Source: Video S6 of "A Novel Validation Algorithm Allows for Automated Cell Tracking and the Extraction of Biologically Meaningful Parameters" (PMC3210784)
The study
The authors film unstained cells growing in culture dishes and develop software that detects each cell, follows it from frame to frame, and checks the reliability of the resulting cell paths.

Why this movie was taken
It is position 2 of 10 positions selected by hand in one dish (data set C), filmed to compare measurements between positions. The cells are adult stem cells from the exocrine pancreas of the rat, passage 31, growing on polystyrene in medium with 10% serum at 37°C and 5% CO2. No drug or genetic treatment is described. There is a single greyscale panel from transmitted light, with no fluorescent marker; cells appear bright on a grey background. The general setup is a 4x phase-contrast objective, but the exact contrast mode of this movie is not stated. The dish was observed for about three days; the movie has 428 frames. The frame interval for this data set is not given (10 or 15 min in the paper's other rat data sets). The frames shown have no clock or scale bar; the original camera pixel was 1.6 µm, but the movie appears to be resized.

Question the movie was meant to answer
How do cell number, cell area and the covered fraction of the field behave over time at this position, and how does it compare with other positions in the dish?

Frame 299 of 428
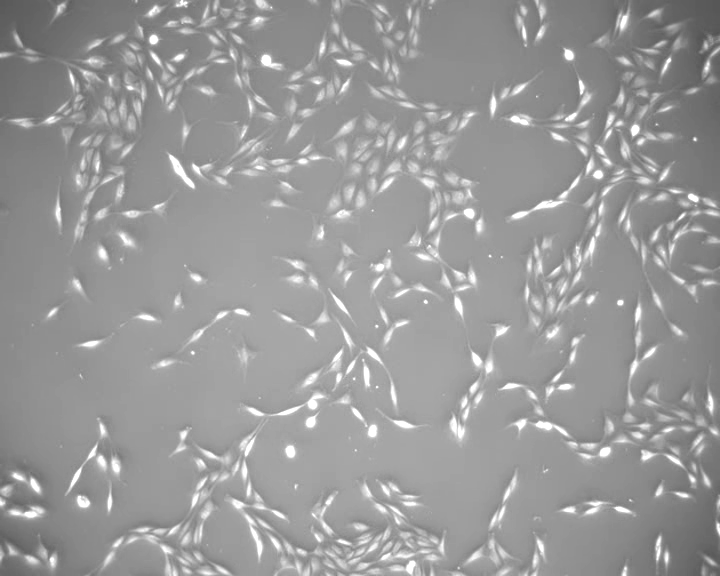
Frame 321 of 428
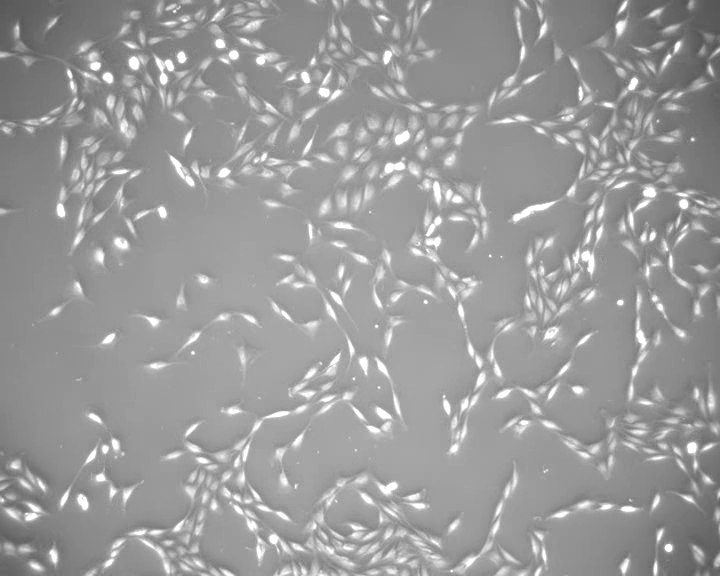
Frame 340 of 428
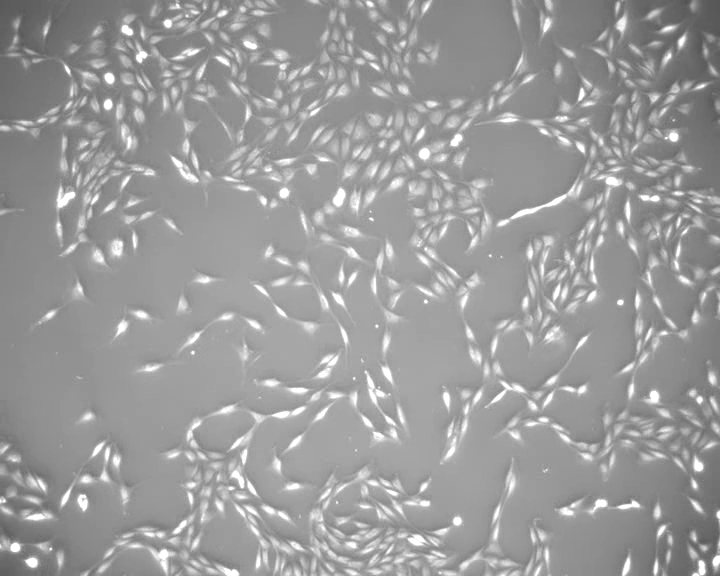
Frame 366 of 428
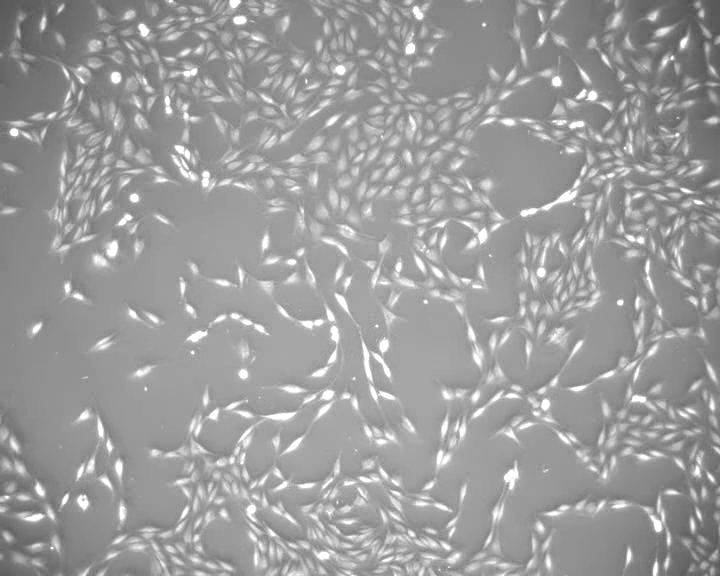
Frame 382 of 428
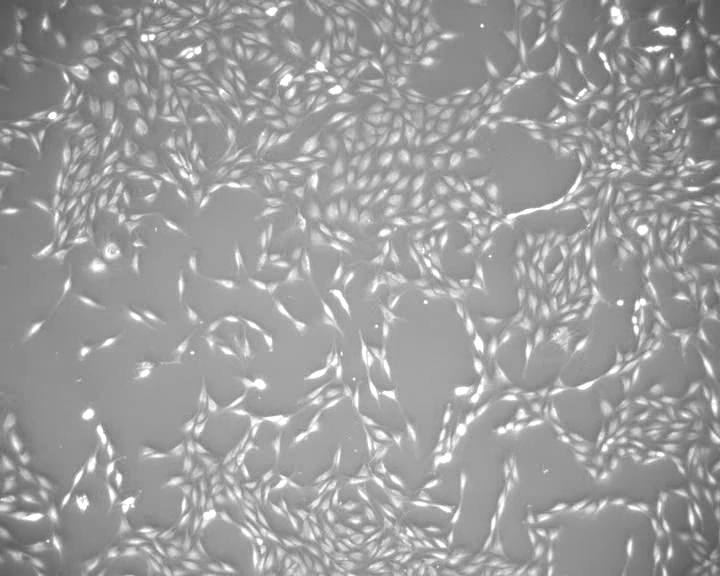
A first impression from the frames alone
A thick free-ended strand of cells docks with the sheet and becomes a smooth curved cable around a gap. Seen: a bright spindle strand juts into open space by frames 281-293 and keeps a free end through about 342. It contacts the sheet by about 354-366, then changes from a beaded row to a smooth concave arc by 379-391. Its cells stay bright and narrow although free surface lies on both sides, where other cells flatten. The gap it encloses is still open at 428. Known: tissue edges under tension form smooth arcs, and cells can bridge non-adhered spans. Inference: after anchoring at both ends the strand may carry line tension, and parts of it may be lifted off the polystyrene, which would explain its brightness and its failure to spread. Ordinary elongation of cells along an edge could look similar.

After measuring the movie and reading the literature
Bright cell strand smooths before it docks
In one film, a row of rat pancreatic cells grows over bare plastic, touches a cell sheet, lets go while its end cell divides and then re-attaches; most of its smoothing and curving came before firm attachment, so the film does not show that docking turned it into a taut cable, although weak tension cannot be excluded.

Three tests that would settle the mechanism, force, adhesion and height, cannot be run on this movie. What follows rests on one strand.

A strand of spindle-shaped cells grows into bare surface and joins a sheet across a gap. It is bright and lasts about 100 frames. In three other positions of the dish, smooth gap borders (2 of 3) and a free-ended strand (1 of 3) also occur, but none as bright and lasting.

The proposed order, docking first and smoothing afterwards, does not hold. Centreline roughness fell from 1.3 px at 296-311 to 0.64 px at 320-325, before any possible touch, and to 0.22-0.29 px at 332-343, before firm contact at about 346-352. A faint touch at 328-332 cannot be excluded, but a dark gap follows it. Curvature reached 0.008 per px by 326-343. It did rise by about a third, to 0.0106, at firm contact, which fits some added tension; a cell leaving the tip and others joining the root could do the same.

The first reader missed a natural release. At 363-366 the end cell rounds and divides, the link disappears, and the end is free until it re-docks at about 374-377. A taut arc should straighten or shorten. Curvature stayed, 0.0133 then 0.0079. The bright end moved 11 px, against 11-12 px at an earlier division with no anchor, so rounding is enough to explain it. Two results point the other way: roughness rose from 0.26 to 0.38-0.46 px, and the next cell body moved one 4-px sampling step away from the lost anchor, then back. With one release over several frames, small or slow recoil cannot be excluded. After re-docking, curvature of this span fell to 0.003-0.006 at 384-399, while the whole arc bowed more, a less reliable measure.

The brightness argument is weak. In 6 of 6 frames sparse cells were brighter than crowded ones, and width barely changed, so brightness beside free surface is usual here. The strand is still brighter than most sparse cells, and its pixels are clipped. Overlap after a side branch merged or local lifting could add to that; neither was tested. Three of four strand maxima remained bright at frame 410, so I do not claim that its cells dim.

The best account, about 70%, is a chain that extends by a crawling tip and by divisions, docks, lets go at a division and docks again. The source passages that I read do not mention it, and Figure S1 was not offered. Tensed cables and suspended sheets are known in keratinocytes. Left as new is one case of release at division and re-docking.

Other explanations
1) Line tension that begins or grows on end-anchoring. For: curvature 0.0076 to 0.0106 at contact, roughness up on release, one-step body shift, later deeper whole arc. Against: most smoothing came first; curvature persisted with a free end (0.0133, then 0.0079) and later fell to 0.003-0.006 while docked; tip jump no larger than without an anchor. Mitosis and cells joining at the root confound all of these. About 15%.
2) Partly lifted or stacked strand. For: brightness 106-111 against sparse-cell medians of 93-99. Against lifting, weakly: it holds its line with a free end, jitter about 0.2 px per frame. Overlap after the side branch merged is at least as likely. Not testable without height. About 13%.
3) Artefact only (clipping, compression, grey jumps). Clipping adds to the smooth look, but strand and docking are real. About 2%.

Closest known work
Nearest opened: PMC4309897 (passages): keratinocyte sheets close non-adherent gaps by multicellular actin cables and form suspended sheets. Same: multicellular structures at a gap. Differs: epithelial cells, patterned non-adhesive areas, actin imaging and force measurement, none of which exists here.
PMC6779758 (passages): multicellular endothelial sprouts in fibrin gels; similar outgrowth, different setting.
Abstract only: PMC8918985 (non-sticky cells bridging leaders and followers), PMC3350529 (tension and curved tissue growth in pores), PMC4910015 (edge retraction and retraction fibres in mitotic rounding).
Left as new: one instance of a strand docking, releasing as its end cell divides, and re-docking. No paper found shows that sequence, but only eight searches were made.

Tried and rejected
Ridge tracing of the whole arc: root end hopped between cells, and failed after about 408; used only for group medians. First centroid curvature: failed at 320-323 and replaced by a check. Evenness of peak brightness: clipped, unusable. Gap area and roundness: gap merged with all background, no result claimed. Automatic tip edge at 359, 368 and 374-378 picks up the neighbouring sheet cell and was ignored. Withdrawn on re-check: that the next cell body stayed at 541-545, and that strand cell bodies dim as the field fills.

